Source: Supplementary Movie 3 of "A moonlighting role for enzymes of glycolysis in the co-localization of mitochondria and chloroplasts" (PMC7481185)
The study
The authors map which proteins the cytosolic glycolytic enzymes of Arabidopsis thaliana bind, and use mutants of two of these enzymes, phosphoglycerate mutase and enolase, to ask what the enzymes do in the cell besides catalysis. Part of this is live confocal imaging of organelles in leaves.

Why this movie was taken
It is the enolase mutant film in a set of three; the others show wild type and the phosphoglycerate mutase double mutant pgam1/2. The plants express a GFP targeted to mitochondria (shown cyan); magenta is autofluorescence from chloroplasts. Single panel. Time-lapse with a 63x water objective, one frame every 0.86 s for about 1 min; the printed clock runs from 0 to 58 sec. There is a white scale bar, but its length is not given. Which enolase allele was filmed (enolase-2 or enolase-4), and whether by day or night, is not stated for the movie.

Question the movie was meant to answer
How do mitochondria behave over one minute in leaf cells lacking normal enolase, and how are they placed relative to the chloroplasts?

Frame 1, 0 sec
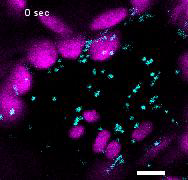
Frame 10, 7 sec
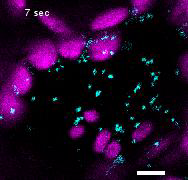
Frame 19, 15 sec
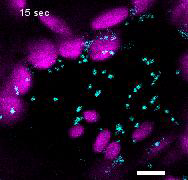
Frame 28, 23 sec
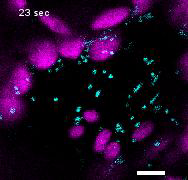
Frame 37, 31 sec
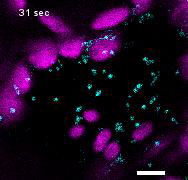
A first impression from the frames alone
Mitochondrial transport appears arrested in what are probably two cell types at once. Seen: in-focus mitochondria keep the same neighbours for 58 s, with no sustained run anywhere, both next to large chloroplasts and around small ones. Known: plant mitochondria normally make actin- and myosin XI-dependent runs lasting seconds. Inference: if large and small chloroplasts belong to different cells, one resting or damaged cell cannot explain the arrest. The cause would then act across the tissue: genotype, low ATP, hypoxia under the coverslip, or sample stress. The pgam1/2 mutant, blocked one step earlier, keeps moving mitochondria in its film, so simple shortage of phosphoenolpyruvate is an awkward explanation.

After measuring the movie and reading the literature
Mitochondria stand nearly still in an enolase mutant
In this one-minute film of a leaf lacking normal enolase, most mitochondria stay put wherever they lie, while many in the wild-type and sister-mutant films travel; the source paper already plots this loss of movement.

This film alone cannot show why its mitochondria are still. It is one field, without viability, ATP, oxygen or actin readout, and there is no second enolase movie. What it does show is clear. Mitochondria in leaf cells normally alternate between rest and runs along actin. Here 0 of 59 tracked mitochondria held 0.5 µm/s for four seconds, against 13 of 131 in the wild-type film and 8 of 84 in pgam1/2; 42 of 59 moved less than 0.5 µm net, against 33 of 131 and 19 of 84. Controls dimmed and made noisy still gave runs. The field is stable and frames do not repeat.

It is near-arrest, not full arrest. Six of 59 tracks moved over 1 µm, eight reached 0.2 µm/s, and every region changed more than a simulated frozen film, though crowded clusters may include tracking swaps.

The reader's step to two cell types is weaker. Chloroplasts differ several-fold in area, which fits epidermis and mesophyll, but no wall or depth series shows it, and only four tracks lie beside the small chloroplasts. Mitochondria near and away from chloroplasts did not differ (25 and 34 tracks, p=0.80). Even two still tissues would not separate genotype from stress of the whole sample, as the reader recognised.

The source paper has already measured the phenotype. Fig. 6d is this film, labelled enolase-2 at midday; the kymograph in Fig. 6h is straight lines; Fig. 6i gives about 0.95 µm for enolase-2 and 0.5 for enolase-4 against 2.3 in wild type. An enolase inhibitor also slows wild-type mitochondria. These data, not the film, favour genotype. The film is stiller than the paper's enolase-2 average, so an added local cause remains possible.

The paper adds what the film cannot. At night enolase-2 moves about as much as wild type, and nuclear-targeted enolase restores movement without restoring association with chloroplasts. That argues against a fixed motor defect and weakens simple fuel shortage, though leak of the enzyme is not excluded. The authors conclude that movement and association are separable and that nuclear enolase is partly responsible; the mechanism is untested here. One mismatch is worth noting: the Fig. 6 caption calls mutant movement random and disorderly, which does not describe this film.

Known work shows slower mitochondria in mesophyll than epidermis and wiggling beside chloroplasts, so cell type may contribute. Supplementary figure images could not be opened. The finding is real, already in the paper, and of low novelty.

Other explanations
1. Local stress, hypoxia or rest in this sample as the main cause (about 25%). For: one field, stiller than the paper's average. In wild type 6% of 105 windows of 9 µm are equally still, so rest is normal locally. Against: 23 of 23 windows are still here and 0 of 16 in pgam1/2 (windows overlap and share one field, so they are not independent); two alleles and an inhibitor in the paper.
2. Illumination damage (below 5%). High light suppresses motility within an hour or so (PMC13042555). Here stillness starts at frame 1, and pgam1/2, at finer pixel scale and so probably higher dose, moves. Laser power is not stated for each film.
3. Cell type or focal plane as a contributor (about 10%). Mesophyll mitochondria are slower than epidermal ones and wiggle beside chloroplasts. Against: chloroplast-adjacent and free mitochondria do not differ here (25 against 34 tracks, p=0.80), and the wild-type film, full of large chloroplasts, has runs.
4. Dimness, fading, drift, repeated frames: rejected.
5. Collapsed actin: untested in enolase mutants; with ENOblock the authors saw no drastic actin change.

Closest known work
Nearest: PMC7481185 (source, opened): same film, same phenotype, two alleles, day and night, rescue, inhibitor. Left as new: only the remark that stillness does not depend on chloroplast contact in this field, and the untested two-cell-type idea.
PMC9553893 (opened): same group's metabolite profiles of these mutants; passages read do not measure organelle movement.
PMC7935954 (opened): mesophyll mitochondria show F-actin-dependent directional runs and F-actin-independent wiggling on chloroplasts; no enolase in the passages read.
PMC13012880 (opened): Arabidopsis mitochondria slower in mesophyll (0.56 µm/s) than in epidermis; no enolase mutant in the passages read.
PMC13042555 (opened): high light and hydrogen peroxide suppress mitochondrial motility; no enolase in the passages read.
PMC2694364 (abstract only): actin turnover needed for mitochondrial movement in root hairs.
PMC13680970 (abstract only): changing the movement of one organelle affects others.

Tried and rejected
Drift, repeated frames, fading and dimness as causes. Pixel-scale correlations were replaced by drift-corrected, µm-matched ones. Dropped claim: that the chloroplast-free zone is the stillest. Correlation suggested it (0.87 against 0.79-0.83), but track displacement does not (0.23 against 0.20 µm, p=0.80). Narrowed claim: near-arrest around small chloroplasts, only 4 tracks. Searches for hypoxia or coverslip arrest and for other glycolytic mutants with reduced organelle motility found no closer plant case. A search on chloroplast size did not settle cell identity.

